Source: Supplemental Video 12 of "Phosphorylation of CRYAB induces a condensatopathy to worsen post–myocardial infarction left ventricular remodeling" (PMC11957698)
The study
The authors use human heart tissue, mice and cultured cells to ask how phosphorylation of CRYAB at serine 59 affects its behaviour. In live cells they use the optoDroplet assay: a protein is fused to mCherry and to Cry2, a plant protein that responds to blue light, to test whether it forms condensates.

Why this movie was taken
To examine CRYAB carrying the human disease mutation R120G under drug treatment. HEK293A cells express CRYAB-R120G-mCherry-Cry2 (red, shows where the fusion protein is). Videos 11 and 12 are cited together for diluent and 25-hydroxycholesterol (25-HC, 40 µM in the text); from the order this is probably the 25-HC one, but the file does not say. Live confocal imaging about 24 h after transfection, 40x oil objective, 37°C; 488 nm light activates Cry2, 561 nm images mCherry. Single panel, no printed clock; the paper analyses 0 to 300 s of activation, frame interval not given. Scale bar 20 µm.

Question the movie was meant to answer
Does the distribution of the red fusion protein change during blue-light exposure, and if so how?

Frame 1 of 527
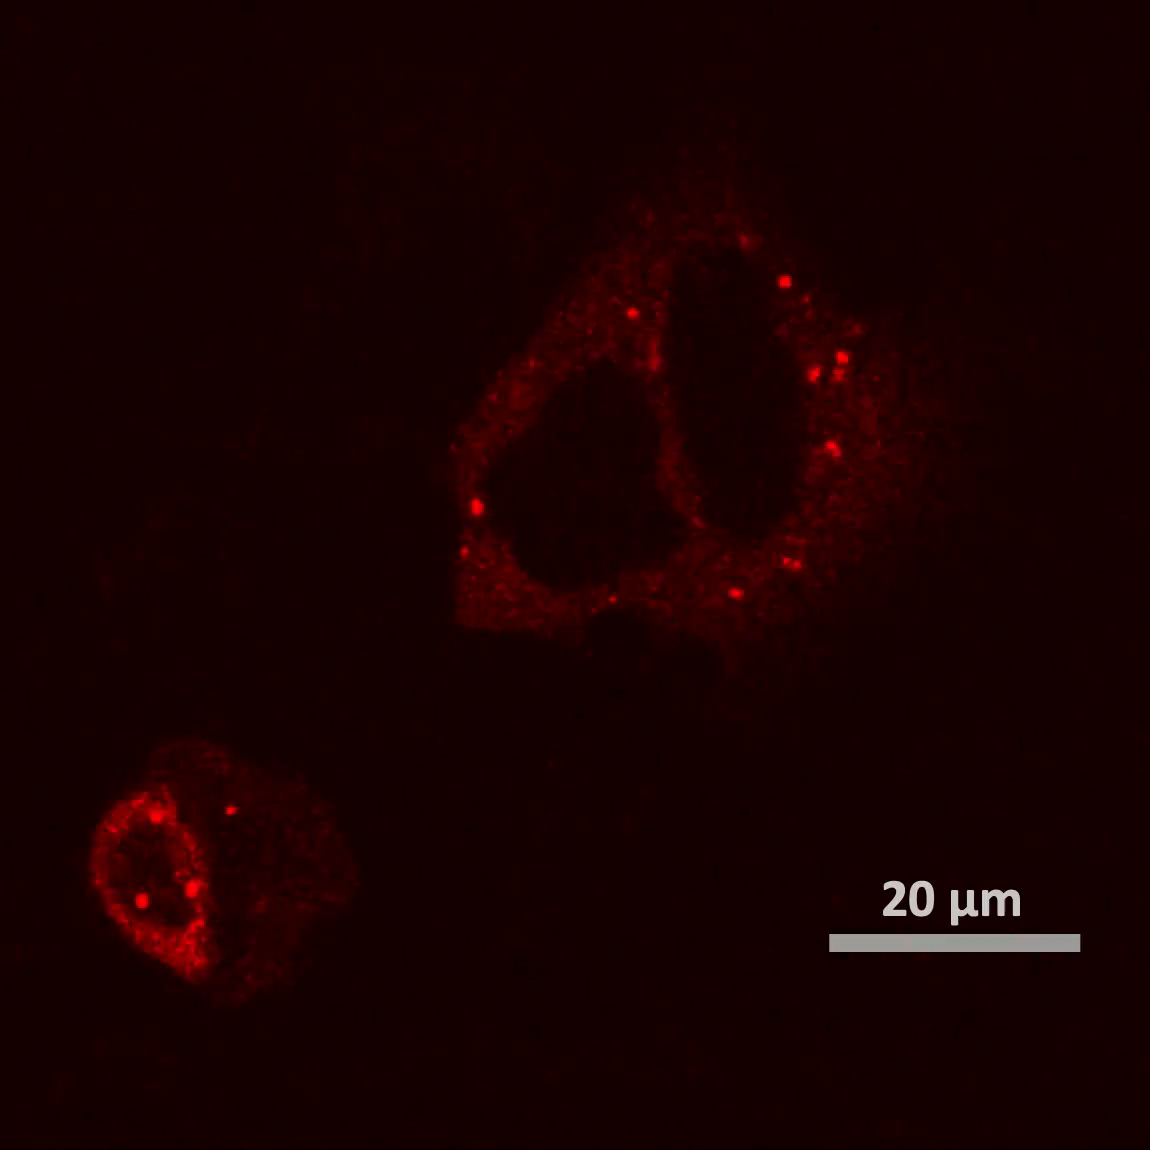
The HEK293A cells are making CRYAB-R120G fused to mCherry and Cry2. CRYAB is a small heat-shock protein that normally assembles into large, dynamic oligomers and holds unfolding client proteins in solution. From other work, R120G destabilises the protein's core domain, so the chaperone itself tends to misfold and aggregate, causing a myopathy that affects the heart. Blue light makes Cry2 self-associate, adding links between fusion proteins; mCherry-Cry2 clusters little on its own [PMC5482817], so the test is whether those links tip mutant CRYAB into condensates. 25-HC, probably present here, has been reported to bind and stabilise CRYAB and so might oppose this, although a later study disputes the binding [PMC6560215].

At this first frame most of the fusion protein is still dispersed: mCherry fills the cytoplasm as a haze and is largely excluded from the nuclei, two of which lie side by side in the larger cell or pair of touching cells. About a dozen compact puncta, roughly 1 µm or less, already sit in that cytoplasm. Fainter specks are present too, at the tip of the elongated nucleus, above the rounder nucleus, between the nuclei and next to the group of three puncta. The small cell carries more fusion protein around its nucleus and a few larger puncta, one apparently in or over the nucleus, beside a much dimmer neighbour. These puncta are probably R120G aggregates formed during the day of expression, though a very early light response cannot be excluded. They set the baseline for judging new clusters.

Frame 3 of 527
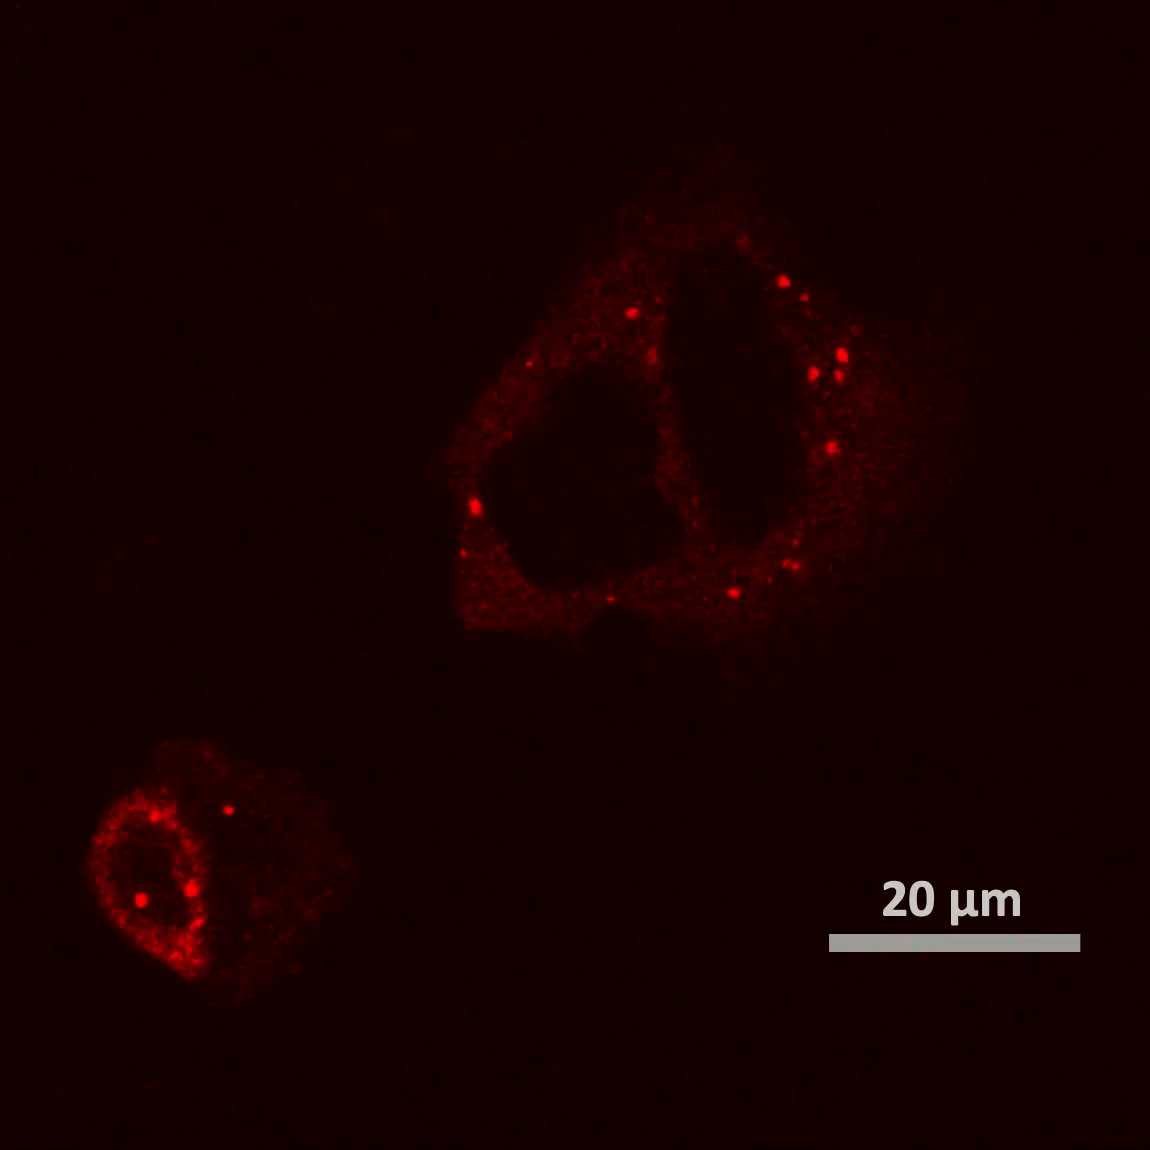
The fusion protein has not visibly condensed yet. Only the second image of the recording has arrived, about 4 s in if the movie spans the 300 s analysed. Every compact punctum in the larger cell or touching pair keeps its place and roughly its size, including the group of three beside the elongated nucleus, and so do the larger ones in the small cell. That persistence fits assemblies that were already there before the light acted, probably R120G aggregates, though it does not show whether they are solid or still exchanging protein.

The cytoplasmic haze falls by about a tenth in one step, and a few specks look sharper against it. Cry2 gathering dispersed protein into small clusters is unlikely to be the cause, because the signal drops in all the cells at once, without matching growth of the puncta. The first image is also softer than the second, so an imaging change explains the step better, and this is not evidence of a light response.

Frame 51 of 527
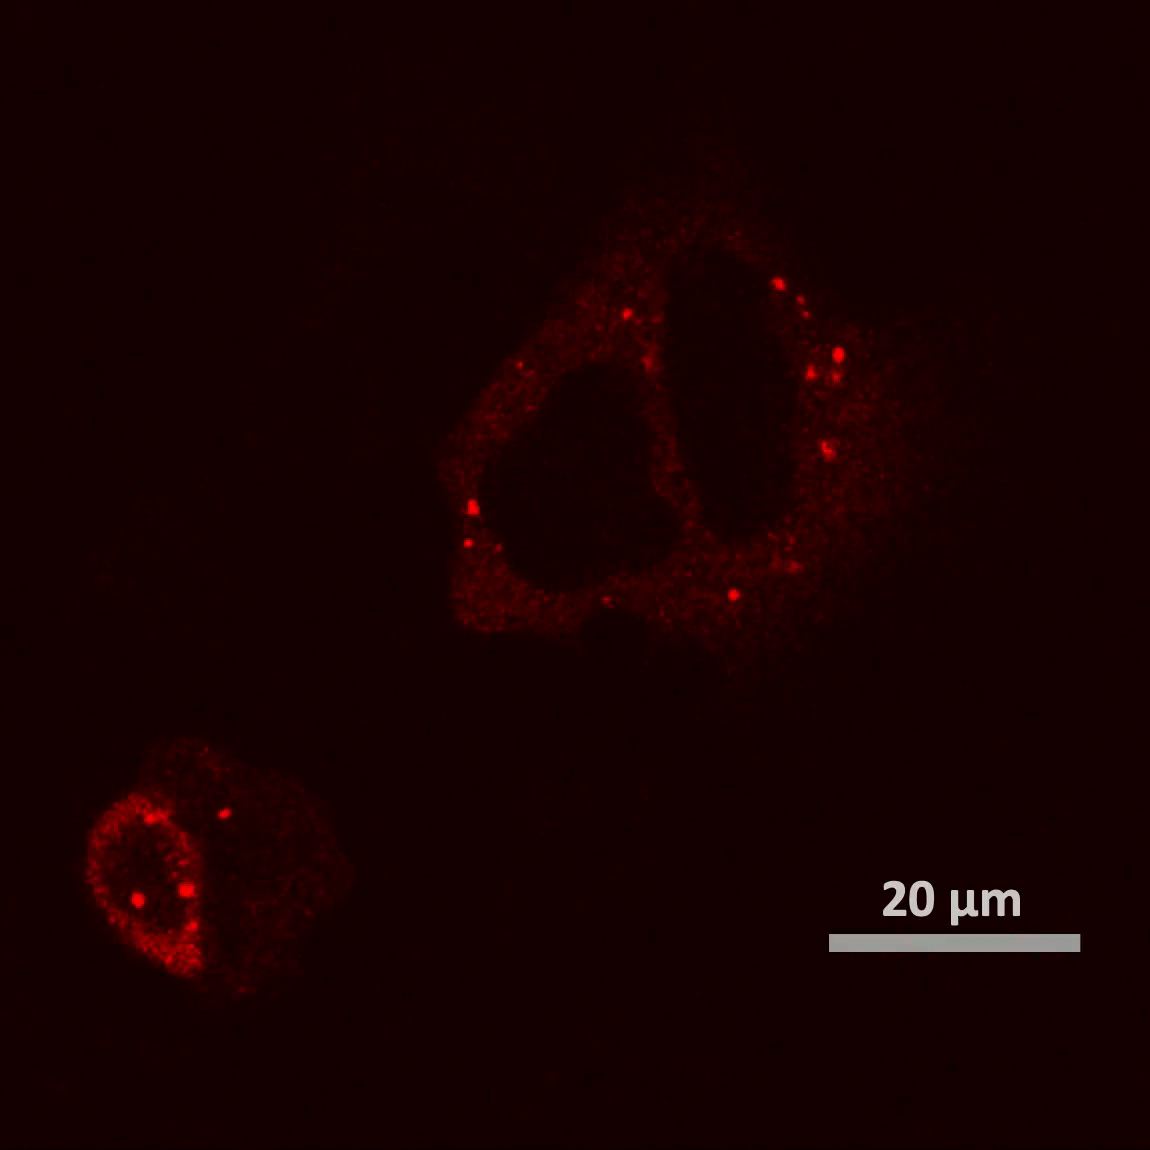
The fusion protein still has not condensed: about a tenth of the way into the movie, most of it remains a fine cytoplasmic haze outside the nuclei, with no wave of new droplets. Cry2 typically self-associates within seconds of blue light, so if the movie spans the 300 s analysed, roughly half a minute has passed and the added links have not yet produced visible droplets. Protection by 25-HC is one possible reason; low expression in the larger cell or pair is another, though the small, brighter cell shows no new droplets either.

The older puncta persist and neither grow steadily nor fuse; the three beside the elongated nucleus stay separate. They jostle and change outline slightly, probably through cytoplasmic motion in and out of the focal plane. A small punctum near the outer edge is now brighter, while the specks below the elongated nucleus have faded, which weakens the earlier hint that they were growing light-induced clusters.

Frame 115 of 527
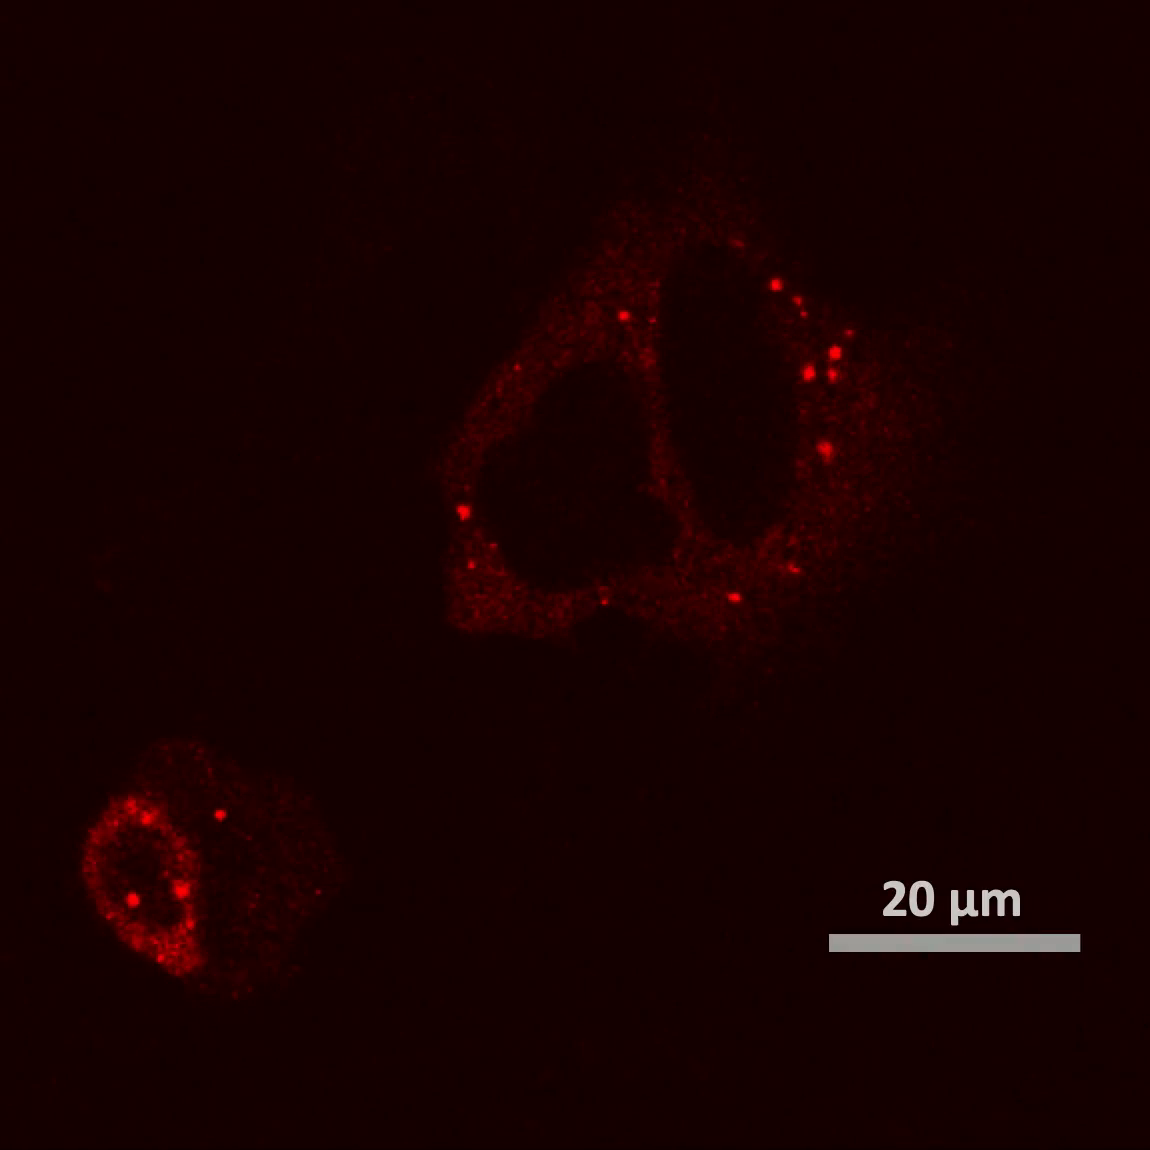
Mutant CRYAB still resists light-driven condensation. About a minute into activation, if the movie spans the 300 s analysed, most of the fusion protein remains dispersed outside the nuclei, and neither the dimmer larger cell or pair nor the brighter small cell fills with droplets. The cytoplasmic haze holds its level, so little net protein appears to be moving into the puncta.

The older assemblies persist. A small punctum shows again next to the group of three, where a faint one stood in the first images before dropping from view, so an existing aggregate returning to the focal plane fits better than a new Cry2-linked cluster. The three neighbours stay about 1.8–2.8 µm apart, centre to centre, without fusing, which fits tethered or gel-like assemblies but does not prove they are solid. Near the opposite edge, the small punctum below the larger one vanishes for one image, returns within about 1 µm and settles roughly 1.5 µm deeper in the cytoplasm, probably the same particle moving through focus; a separate, fainter speck sits nearer the rounder nucleus. Without the diluent control, 25-HC protection remains only a possibility.

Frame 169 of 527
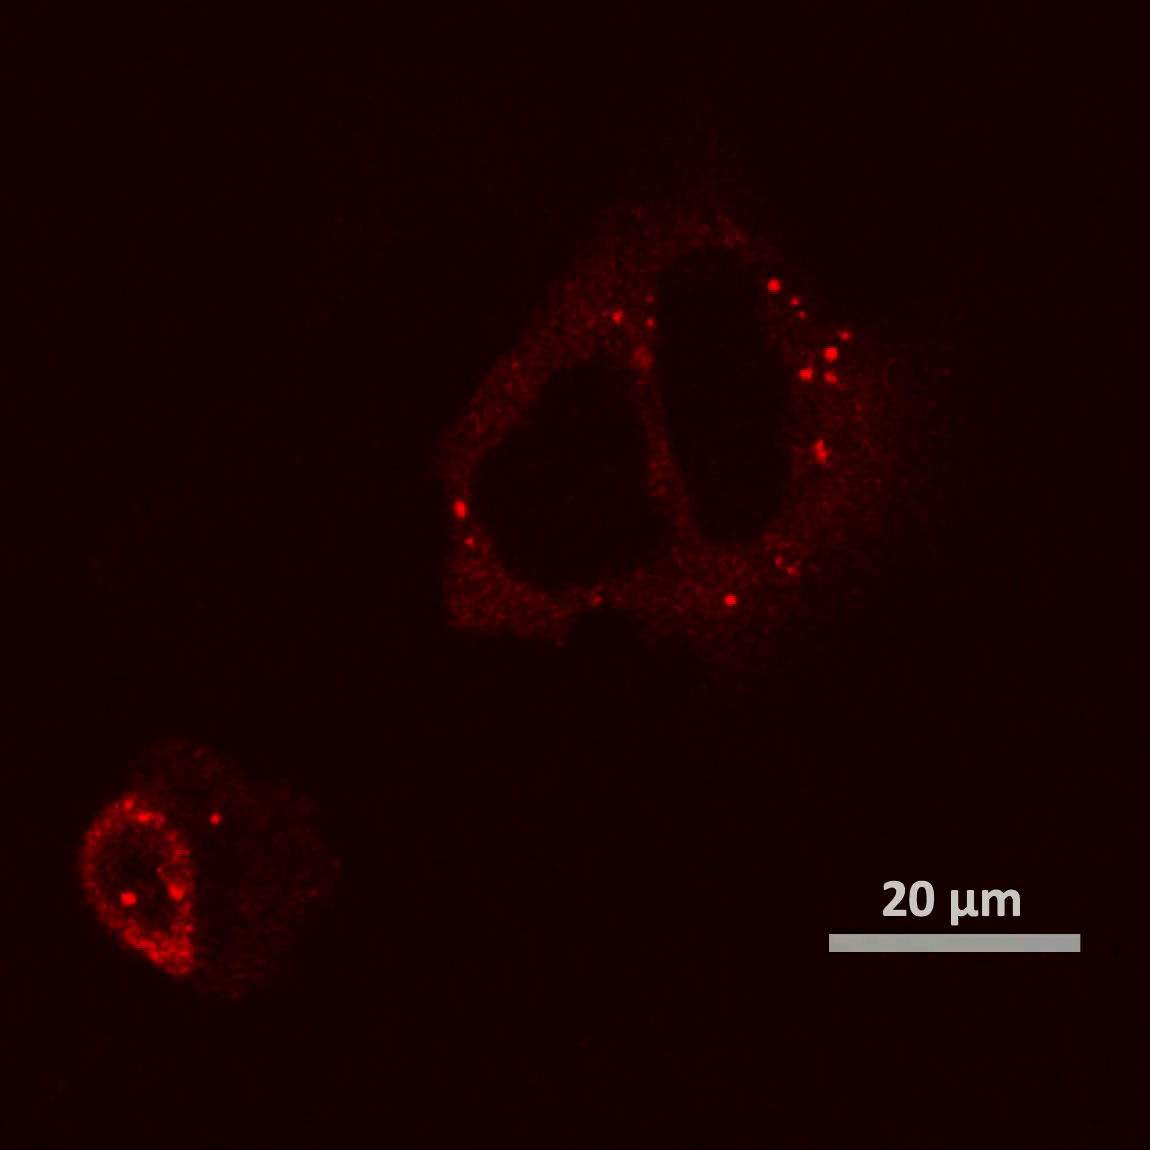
Mutant CRYAB remains mostly dispersed about a third of the way through the movie, so continued Cry2 activation has still not pushed it into a wave of new droplets. The haze is not clearly depleted in either the larger cell or pair or the small cell, and the established puncta are not growing. The system looks close to a steady state, with little net recruitment.

One small event differs. In the dim neighbour of the small bright cell, a tiny speck flickers on near the cell's far edge, where nothing stood above the haze in the first minute. It could be a first Cry2-driven cluster or a particle entering focus.

Existing assemblies also shift in the cytoplasm. Near the outer edge, the small punctum drifts toward its larger neighbour, closing from roughly 4 to under 3 µm, yet stays separate, probably carried by local cytoplasmic flow or the cytoskeleton. Beside the elongated nucleus, one punctum turns dimmer and ragged, and one of the group of three loses contrast; irregular aggregates tilting through focus fit this. The small punctum beside that group dims and brightens again, which also favours focal movement over new clustering.

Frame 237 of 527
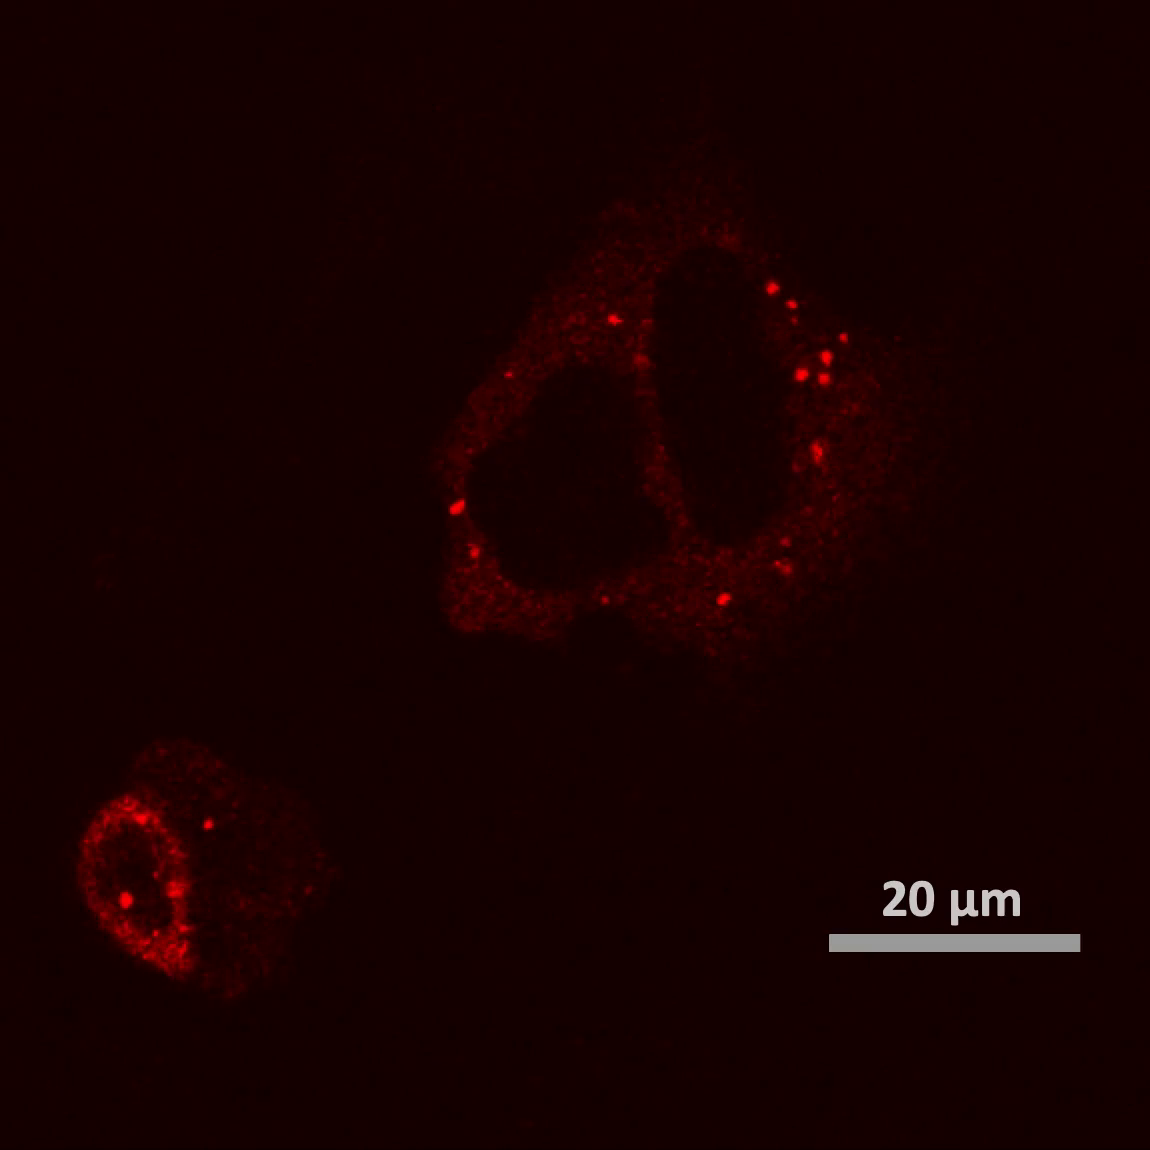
Mutant CRYAB still shows no burst of light-driven condensation nearly halfway through the movie. Most of the fusion protein stays dispersed in both the larger cell or pair and the small cell, and the haze in the larger cell or pair keeps its level.

The speck at the far edge of the dim neighbouring cell now stays on. It was absent in the first minute, so it is the best candidate for a Cry2-driven cluster, though a particle settling into focus would look alike. The speck above the rounder nucleus flickers but has been present from the start, so it is an older assembly. The small punctum beside the group of three brightens strongly, then eases; recruitment or a shift of focus could do this.

Near the outer edge, the small punctum meets a second small particle. They lie about 1.2 µm apart, then read as one elongated particle and finally as one compact punctum. Brightness hardly rises, so coalescence and overlap along the line of sight cannot be told apart. This punctum also moves away from its larger neighbour again, from under 3 to nearly 4 µm, so the earlier approach was reversible jostling. Beside the elongated nucleus, the group of three remains separate.

